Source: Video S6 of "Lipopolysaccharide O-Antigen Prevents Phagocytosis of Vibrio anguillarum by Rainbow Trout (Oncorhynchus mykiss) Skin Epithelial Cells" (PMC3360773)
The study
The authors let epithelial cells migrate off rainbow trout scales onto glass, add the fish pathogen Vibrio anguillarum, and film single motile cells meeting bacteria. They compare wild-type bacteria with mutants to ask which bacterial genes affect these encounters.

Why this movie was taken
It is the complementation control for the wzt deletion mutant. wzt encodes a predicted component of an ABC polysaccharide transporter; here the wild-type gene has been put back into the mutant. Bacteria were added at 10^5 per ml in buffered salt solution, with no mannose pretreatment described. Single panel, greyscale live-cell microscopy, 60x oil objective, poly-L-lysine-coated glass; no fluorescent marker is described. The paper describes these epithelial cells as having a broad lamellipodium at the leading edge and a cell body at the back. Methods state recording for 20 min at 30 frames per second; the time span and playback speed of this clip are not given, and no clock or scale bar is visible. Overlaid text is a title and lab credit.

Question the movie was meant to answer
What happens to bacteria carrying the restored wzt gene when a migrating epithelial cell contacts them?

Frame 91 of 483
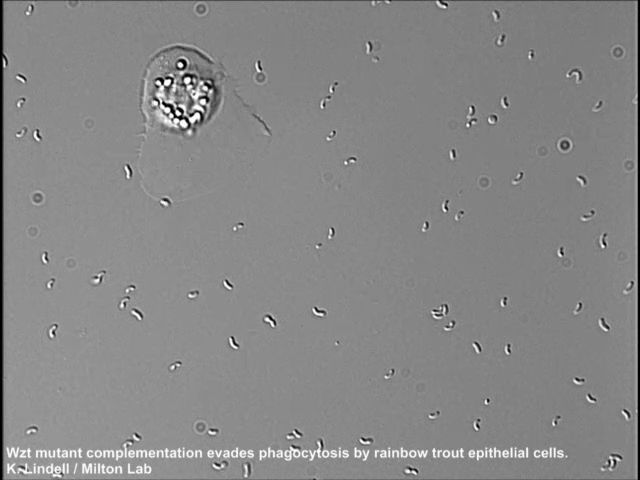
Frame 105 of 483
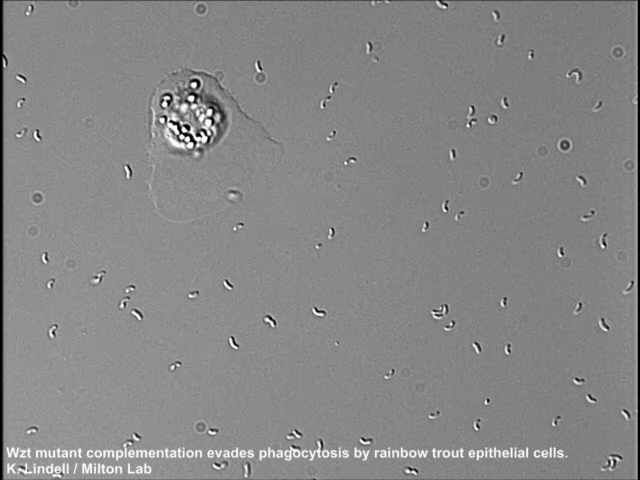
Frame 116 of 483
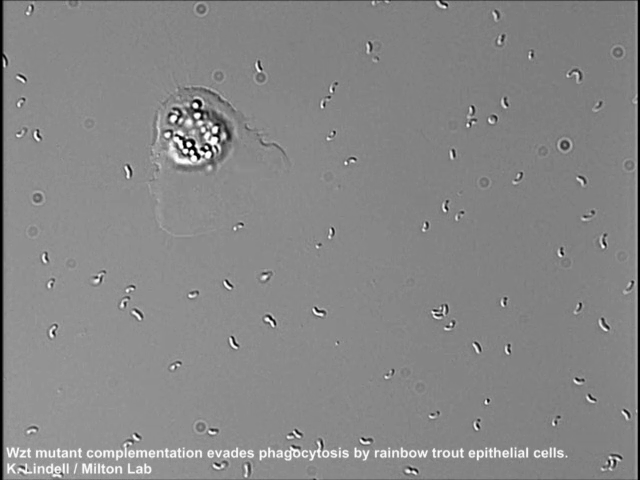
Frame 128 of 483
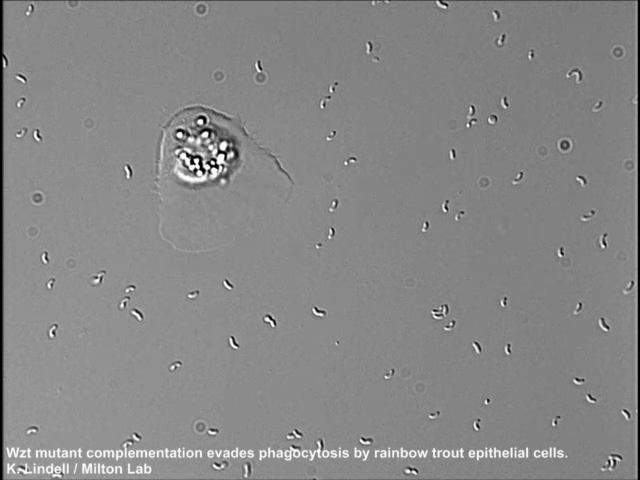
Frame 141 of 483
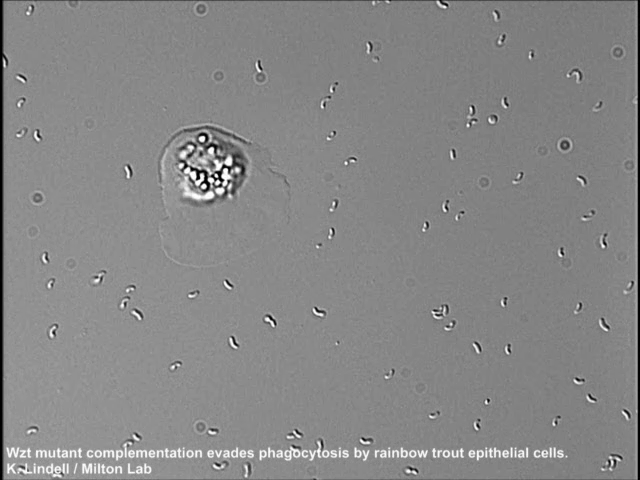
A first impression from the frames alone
One bacterium is lifted, escapes, resettles and is dislodged a second time by the same cell. Seen: a rod at the front blurs as the margin pushes under it (91-105). It leaves over open glass (105-116) and skirts the side of the cell, and a sharp rod appears beyond the wing by about 128 and stays. The spreading wing reaches that rod and it leaves again (about 220-235), with a blurred streak just outside the margin. Inference: contact need not kill, coat or permanently alter the bacterium, and release is repeatable for one individual. Background frames escape as a single outcome; a cycle of release, re-attachment and re-release would be a richer interaction and could spread bacteria locally. Identity across the out-of-focus stretch is almost certain but not continuous.

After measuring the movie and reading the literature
One bacterium displaced twice by one skin cell
In one clip, one bacterium is lifted off the glass by a crawling fish skin cell, moves to open glass beside it, sticks down again, and comes off a second time when the same cell spreads sideways into it.

This is one bacterium in one movie, without label, viability marker or known clock.

A rod lies on the glass in the path of a crawling trout skin cell. At about frames 84-90 the thin front reaches it; the rod tips up, blurs and rides over the sheet until 105. It leaves the front at 106, crosses open glass and curves back along the cell's right side. I can place it in every frame to 122, when it comes into focus 30 px from the spot where a sharp rod first appears at 123.

The weak point is that another rod had just been knocked loose. At 122 it was a thin streak about 78 px from the landing site. The tracked rod once moved 58 px in a frame, so a swap is unlikely but not excluded.

The landed rod stays for 110 frames, dropping flat at 174 without leaving its spot. The cell then spreads a side wing. Its margin reaches the rod, which vanishes between 232 and 233; one blurred streak lies outside the margin in 233. The first reader used a streak at 235, but that fits a neighbour present since frame 1 that left between 234 and 235. The reader's sequence stands, on different evidence.

Is this more than ordinary displacement? No lost rod was found at x > 340, away from the cell's strip, so losses go with the cell. A second rod is also lifted, drifts off and sticks again by 289. In the wild-type and mannose movies free rods settle on open glass with no sign of a cell releasing them. The full cycle was found in none of four other movies, though not every rod was tracked there, and one wild-type rod stayed on the margin without release. The simplest account is lifting without a lasting grip, then normal sticking to coated glass. Cause, viability and surface change are untested.

The paper says that bacteria are displaced into the medium or to the side, where they remain. Its Figure 1 follows the second rod to its new place as circle b and circles the neighbour as a; our rod appears to be the uncircled speck above it. I found no description of one bacterium displaced twice. Macrophages are known to shovel a sheet under bound E. coli before engulfing them; here the lift occurs but the hold does not last.

What is left as new is a second displacement of one rod: real, but small and largely expected.

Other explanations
1. Identity swap at 121-123 (the rod released at 121, or a bulk swimmer, landed instead): about 9%. For: two rods loose at once; steps up to 58 px occur. Against: 30 versus 78 px, the tracked rod coming into focus at 122, only one object in view at 123.
2. Second loss inward or uptake: about 4%. For: departure captured in one frame. Against: an outward streak at 233 and no rod-like object seen over the wing in 233-239; the small dot under the wing at about (318,245) was there before.
3. Swap during the stay at 173-174: about 2%. For: abrupt pose and contrast change. Against: same place, no second free rod near it.
4. Spontaneous release coinciding with the wing: about 5%. For: rods do not always stay put in principle. Against: both wing rods left within two frames of each other as the margin passed, and no loss was found at x > 340.
5. Active repulsion or altered bacterial surface: not tested by anything here.

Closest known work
PMC3360773 (source, opened): nearest. Same movie; reports displacement to the medium or to the side and illustrates one relocated rod. Left as new: only the second displacement of one tracked rod, n = 1.
PMC3791455 (Moller 2013, opened at passages): a macrophage lamellipodium moves under surface-bound E. coli and breaks its bonds to the surface. Same lifting step; differs in that a filopodium-fimbria hook holds the bacterium and it is engulfed.
PMC5491521 (abstract opening only): bacteria on glass held by reversible tethers; no host cell.
PMC7042694 (abstract opening only): cell-by-cell tracking of reversible attachment in Pseudomonas; no host cell.
PMC12462119 (abstract opening only): salmon keratocytes exposed to bacteria, gene expression.

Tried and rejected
The streak at 235 as the departure of the resettled rod: set aside, since the lower rod left then; the streak at 233 replaces it. An automatic tracker locked on to the cell and was discarded; positions come from background-subtracted peaks checked by eye. The census of settling events is contaminated by cell margins, pivoting rods and threshold flicker, so no rates are given. The list of lost objects (20 entries) contains some cell parts and one pivoting rod, so it is used only for where losses fall. A first script failed on import.

